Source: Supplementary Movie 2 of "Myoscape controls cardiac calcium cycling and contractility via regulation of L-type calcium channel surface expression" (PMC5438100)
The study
The authors investigate Myoscape (FAM40B/STRIP2), a candidate heart protein, and ask what it does in heart muscle, using cultured rat heart muscle cells, zebrafish embryos and mice. In zebrafish they inject embryos with a morpholino against a splice site of the Myoscape orthologue, or with a standard control morpholino at the same concentration.

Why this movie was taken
It is the control half of a pair; the other movie shows an embryo given the Myoscape morpholino. It is video microscopy of the heart of a live zebrafish embryo injected with the control morpholino, at 48 h post fertilization (the caption says 'infected', the text 'injected'). It is a single transmitted-light view with no fluorescent marker; the figure with matching embryos shows them in lateral view. The embryo medium contained phenylthiourea to inhibit pigmentation. No labels, clock or scale bar are visible in the frames supplied; the frame interval and scale are not stated, and the text does not say whether playback is real time.

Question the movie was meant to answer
How do the heart and its surroundings look and behave over time in an embryo given the control morpholino at this stage?

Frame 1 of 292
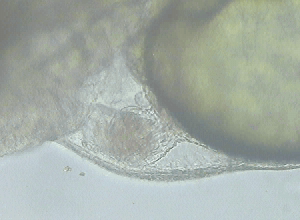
This is the two-chambered heart of a 48-hour zebrafish embryo, lying in the pericardial cavity between the head and the large, opaque yolk. Venous blood returns across the yolk to the sinus venosus, enters the thin-walled atrium, crosses the atrioventricular canal into the thicker ventricle, and leaves through the outflow tract toward the gill arches. At this stage, other work shows, pacemaker cells at the venous pole start each beat, conduction slows at the canal so that the atrium contracts first, and looping has brought the chambers partly side by side. The embryo is small enough to get oxygen by diffusion, so it can survive even with a failing heart.

The control morpholino should leave Myoscape intact, so this heart sets the baseline for contraction and fluid balance against which the knockdown is judged. Here haemoglobin tints the central part of the heart, showing that blood is held in a chamber; the chambers overlap in this view, so I can't say confidently which one. The heart occupies much of the cavity, with clear fluid only in pockets above it and beside the yolk, and the body wall bulges modestly, which argues against marked pericardial oedema. A single frame cannot show the phase of the beat.

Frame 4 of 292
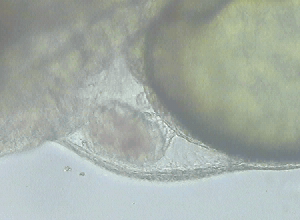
The heart is beating: within three frame intervals its walls change shape and the blood is redistributed, while the yolk and outer body wall stay put, so the cardiac muscle is moving rather than the embryo. Blood is first held in a compact, round central pool with a pale region on its head side. The wall facing the yolk, at first drawn out straight, then bulges into a smooth curve. Last, the haemoglobin tint spreads headward into a larger oval and comes closer to the outer wall.

This order fits an atrium emptying into a relaxing ventricle, but because the chambers overlap I can't trace flow through the canal. The paler rim around the pool, which looks narrower once the oval fills, probably combines myocardium with the cardiac jelly known at this stage. Calcium-triggered sarcomere shortening would drive the contraction. The pericardial outline stays steady, and with no stated interval this partial cycle gives no heart rate.

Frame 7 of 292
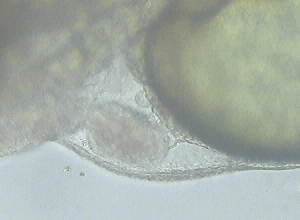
The heart passes from peak ventricular filling into the start of ejection. The yolk-side wall, rounded and separated from the yolk by a fluid gap, stretches out until it nearly meets the yolk surface, and the haemoglobin tint reaches its widest spread, about a fifth larger than when the interval began. The wall then pulls back into a curve, leaving a short strand toward the yolk that is probably the sinus venosus or its attachment, and the tinted area shrinks again. Because the stretch follows straight after the compact pool gave up its blood, it fits a ventricle distended by atrial contraction, and the recoil fits the onset of ventricular contraction.

While the wall is stretched, the tint divides into two areas along a dark curved line, possibly where atrium and ventricle meet or overlap. After the recoil the tint is paler and more even, so blood has been redistributed, though I can't tell how much was ejected. The yolk-side wall is still curved rather than drawn out straight, so the beat is not yet complete. The stretched shape persists for two nearly identical frames, a repeated video frame rather than a pause. The pericardial outline remains unchanged.

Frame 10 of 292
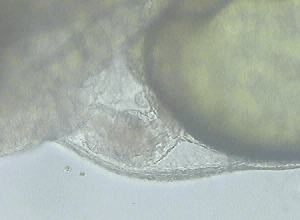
The ventricle is probably ejecting: the haemoglobin-tinted area shrinks by nearly a third, from a broad oval to a more compact mass, and pale, creased tissue takes over the yolk-facing side. As it shrinks, a patch of head-side tissue just beyond the heart's upper edge briefly darkens and reddens, which fits blood entering the outflow tract or the vessel beyond it. Sarcomere shortening would pull the myocardium inward, wrinkling the inner layers and crowding the cardiac jelly, though a partly emptied atrium folding beside the ventricle could also give the creases. The yolk-side wall loses its curve and draws into a straight line running from the strand at the yolk to the body wall. Most of this change happens in the first two intervals, and then it slows.

The drawn-out wall now borders mostly pale tissue rather than a blood-filled sac, so it could be inflow tissue pulled taut by the contracting ventricle. The straight wall and compact pool resemble the first frame, supporting a repeating beat. Pericardial fluid shifts around the heart while the outer outline holds, so the cavity accommodates each beat without visible distension.

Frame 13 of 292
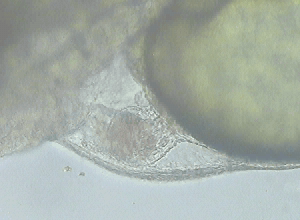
The heart moves from the end of ejection into refilling: blood leaves the head-side region, and a round, sharply bounded pool re-forms at the centre. The haemoglobin tint first withdraws from the head side, leaving pale, faintly mottled tissue, and then the central pool becomes larger by roughly a third, rounder and slightly darker, with a crisp curved edge facing the head. The likelier reading is that the ventricle has ejected while the atrium fills, because a single lumen being squeezed by thick walls should not grow. The deepening tint suggests a longer blood path or more densely packed red cells, as expected of a filling chamber.

The yolk-side wall stays taut while the creased tissue beside it rearranges slightly, so this motion is mainly within the heart. The arrangement closely matches the first frame, further supporting a repeating beat. The middle two frames are nearly identical, a repeated video frame, so I can't judge speed closely. The pericardial outline remains steady.

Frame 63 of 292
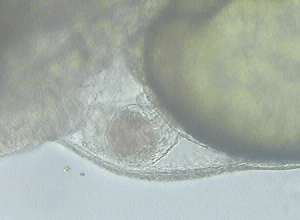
The heart keeps a regular rhythm with no sign of failing: a full beat still takes about 12 frame intervals, as it did at the start, so pacemaking and conduction appear stable. The blood makes the same excursion, from a round central pool into a broad oval reaching the head side, then back to a round pool. The spread is abrupt, mostly within two intervals, while the return is more gradual. This fits quick atrial emptying into a relaxed ventricle, followed by ventricular ejection as the atrium refills, though the chambers overlap too much for either to be traced directly.

The current round pool is slightly later in the beat than the one in the last note, so its sharper edge is not a lasting change. Pericardial fluid and body wall outline are unchanged, so no oedema develops over these beats.

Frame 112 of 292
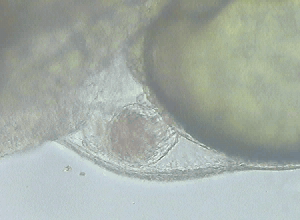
The heart keeps its stable, two-stage pumping rhythm: the beat still takes about 12 frame intervals, and 49 intervals, roughly four beats, return it to nearly the same phase. Over the latest beat, the yolk-side wall bows out as the blood pool loses its sharp edge, then haemoglobin spreads headward into a broad, paler oval within about three intervals. The head side then pales over several intervals while the central pool rounds up, darkens and slightly enlarges.

That enlargement favours an atrium refilling as the ventricle ejects, and weakens the alternative of one lumen being squeezed small. A faint tinted patch left on the head side is probably residual blood in the ventricle, and tint at the yolk margin near the inflow strand may be returning venous blood; neither chamber is traced directly.

The pericardial fluid pockets and body wall outline are unchanged, so this control shows no developing oedema or visible congestion.

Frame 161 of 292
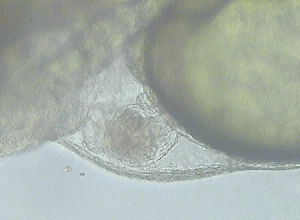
The heart is pumping as steadily as before: about four more beats have passed at roughly 12 frame intervals each, and the tissue looks unchanged, with the same round central pool, taut yolk-side wall and fluid pockets. Pacemaking, conduction and fluid balance therefore remain stable in this control.

In the latest beat, the heart's outline broadens on the head side while the haemoglobin tint is still mainly central, and one or two intervals later the tint fills the oval. The ventricle may thus be relaxing as blood enters, although tissue moving through focus could add to this. Blood then withdraws over several intervals, and tint becomes clearer at the yolk margin near the inflow strand before the central pool re-forms, which fits venous return refilling an atrium.

The pool rounds and darkens as before. Its tinted area changes little this time, but its upper wall again climbs steadily outward while it darkens, as it did in the previous beats, which supports a chamber filling rather than one being squeezed. The head-side patch seen last time is now mostly absent, probably a small difference in phase.

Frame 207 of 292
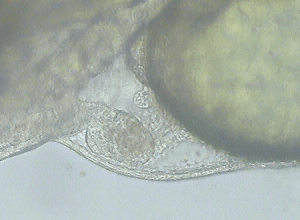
The heart is still beating steadily, with about 12 frame intervals per beat, so pacemaking looks stable. The focal plane has changed since the last note, so the sharper walls and speckled texture are not tissue changes.

Blood gathers into a dark, round pool, then within about two intervals spreads through a broad oval, which fits filling of a relaxed ventricle. As the oval pales and narrows, tint appears in the tissue beyond its head-side upper edge, probably blood leaving through the outflow tract, and at the yolk margin, probably venous return. The oval's yolk-side wall makes the largest excursion; the head-side wall moves about a quarter to a third as far and in the same direction, toward the yolk on filling and back toward the head on emptying. The ventricle therefore slides as well as changes length. At its fullest, one smooth outline encloses the whole oval, which makes my earlier split into head-side ventricle and central atrium less secure.

A small, rounded cell cluster on the pericardial wall between heart and yolk barely moves and may be proepicardium. Other work describes it on the pericardial wall next to the atrioventricular junction from about 50 h [PMC4048602], so this would be early.

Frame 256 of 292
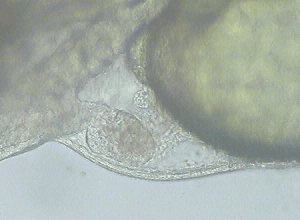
The control heart is in the same condition as four beats earlier: one beat still takes about 12 frame intervals, and the myocardium, pericardial fluid and body wall look unchanged, so pacing is steady with no sign of oedema.

This beat favours two chambers stacked along the line of sight. The pool condenses into a dark, blurred core, and within one interval a sharply outlined oval swells around it while the core shrinks to a small remnant. That fits an atrium, outside the focal plane, squeezing its blood into a relaxed ventricle, and argues against a single lumen. The oval then narrows more slowly, over about five intervals, as tint appears in the tissue beyond its upper head-side edge, probably ejection into the outflow tract. I would therefore replace my side-by-side split with a ventricle spanning the whole oval and an overlapping atrium.

As the ventricle fills, its yolk-side and upper walls move outward, while the head-side wall follows the yolk-side wall for about a quarter to a third of its distance and returns as the chamber empties. The ventricle thus lengthens almost entirely toward the yolk, and is carried that way as it does so.

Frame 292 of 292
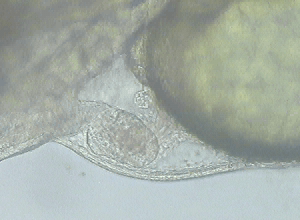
The control heart ends the movie pumping as it began: three more beats of about 12 frame intervals return it to nearly the same phase, with unchanged pericardial fluid and body wall.

The chambers again appear to act reciprocally. Blood gathers over several intervals into a dark core, probably the atrium filling, while the ventricle stays small and pale. Within about one interval the ventricle swells and the haemoglobin tint spreads through it. The creased tissue on its yolk side narrows at the same time, then broadens again as the ventricle shrinks, which fits atrial or inflow tissue emptying and refilling. At its fullest, the ventricle shows paired wall contours, probably myocardium and endocardium.

The ventricle does most of its narrowing within about three intervals of peak filling, so the slow phase I attributed to ejection is mainly atrial refilling.

This baseline shows coordinated pumping without visible oedema, but roughly 24 beats of unknown duration give neither heart rate nor slow fluid changes.

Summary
This two-chambered embryonic heart pumps by alternating its chambers. Known pacemaker activity at the venous pole starts each beat, the atrium empties through the canal, and the ventricle then ejects toward the gill arches. From frame 1 to 292 the heart makes about 24 beats of 12.3 frame intervals each, evenly spaced with no dropped or added beat. In each beat, haemoglobin-tinted blood gathers into a dark, compact pool whose upper wall climbs outward as it fills (frames 1–3, 63), then spreads within one to three intervals through a broad oval. As the oval narrows, over about five intervals, tissue beyond its upper head-side edge briefly darkens and reddens in every beat, probably the ejected blood entering the outflow tract. Tint at the yolk margin is raised while the pool is refilling and fades when it is full, which fits venous return. Later beats (frames 207–292) fit an atrium outside the focal plane emptying into an overlapping ventricle better than my early side-by-side reading. Focus changes between frames 161 and 207, mostly near frames 164–172, so the sharper walls afterwards are not tissue changes. The pericardial outline stays steady throughout.

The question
The control embryo's heart beats regularly, with chambers that fill and empty reciprocally, and it occupies much of a modestly bulging pericardial cavity. Fluid lies in limited pockets, without marked oedema or obvious blood congestion, in frames 1, 63, 207 and 292. In the paired morphant movie, by contrast, a thin, stretched heart without visible blood tint crosses a greatly enlarged cavity and contracts about once every 33 intervals. Frames 1–13 show the first beat, frames 207–292 give the clearest ventricular outline, and the kymograph shows the rhythm. The movie answers the question partly: appearance and rhythmicity are clear, but unknown frame interval and scale prevent measuring heart rate or output, overlapping chambers hide the canal, and one embryo cannot show variation. One frame in six is a repeat, as when 25-per-second video is stored at 30; if it plays in real time, which is a guess, the rate would be near 145 beats per minute. It cannot by itself show what Myoscape does.

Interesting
A small, rounded cell cluster sits on the pericardial wall between heart and yolk and hardly moves with the beat (faint in frames 1 and 10, clear in 207 and 292). It may be proepicardium, the source of the epicardium, which other work first sees beside the atrioventricular junction at about 50 h [PMC4048602] or later [PMC6633599]; I am moderately confident. A tcf21 or tbx18 reporter, followed by later imaging, would test this.

The ventricle's yolk-side wall makes most of the excursion, and the head-side wall follows it in the same direction for only about a quarter to a third as far (frames 207–292). The chamber therefore slides toward the yolk as it fills and toward the head as it empties. This could reflect anchoring near the outflow tract, regional differences in contraction, or motion out of plane; confidence is moderate for the motion and low for the cause. Fast light-sheet imaging with labelled myocardium could separate these.

At full filling the ventricle shows paired wall contours (frames 276 and 288), probably myocardium and endocardium separated by cardiac jelly, which theory says lets modest muscle shortening close the lumen [PMC6463132]. I am moderately confident in the layers but not in the function here. Dual myocardial and endocardial reporters, with hyaluronidase to thin the jelly, would test both.

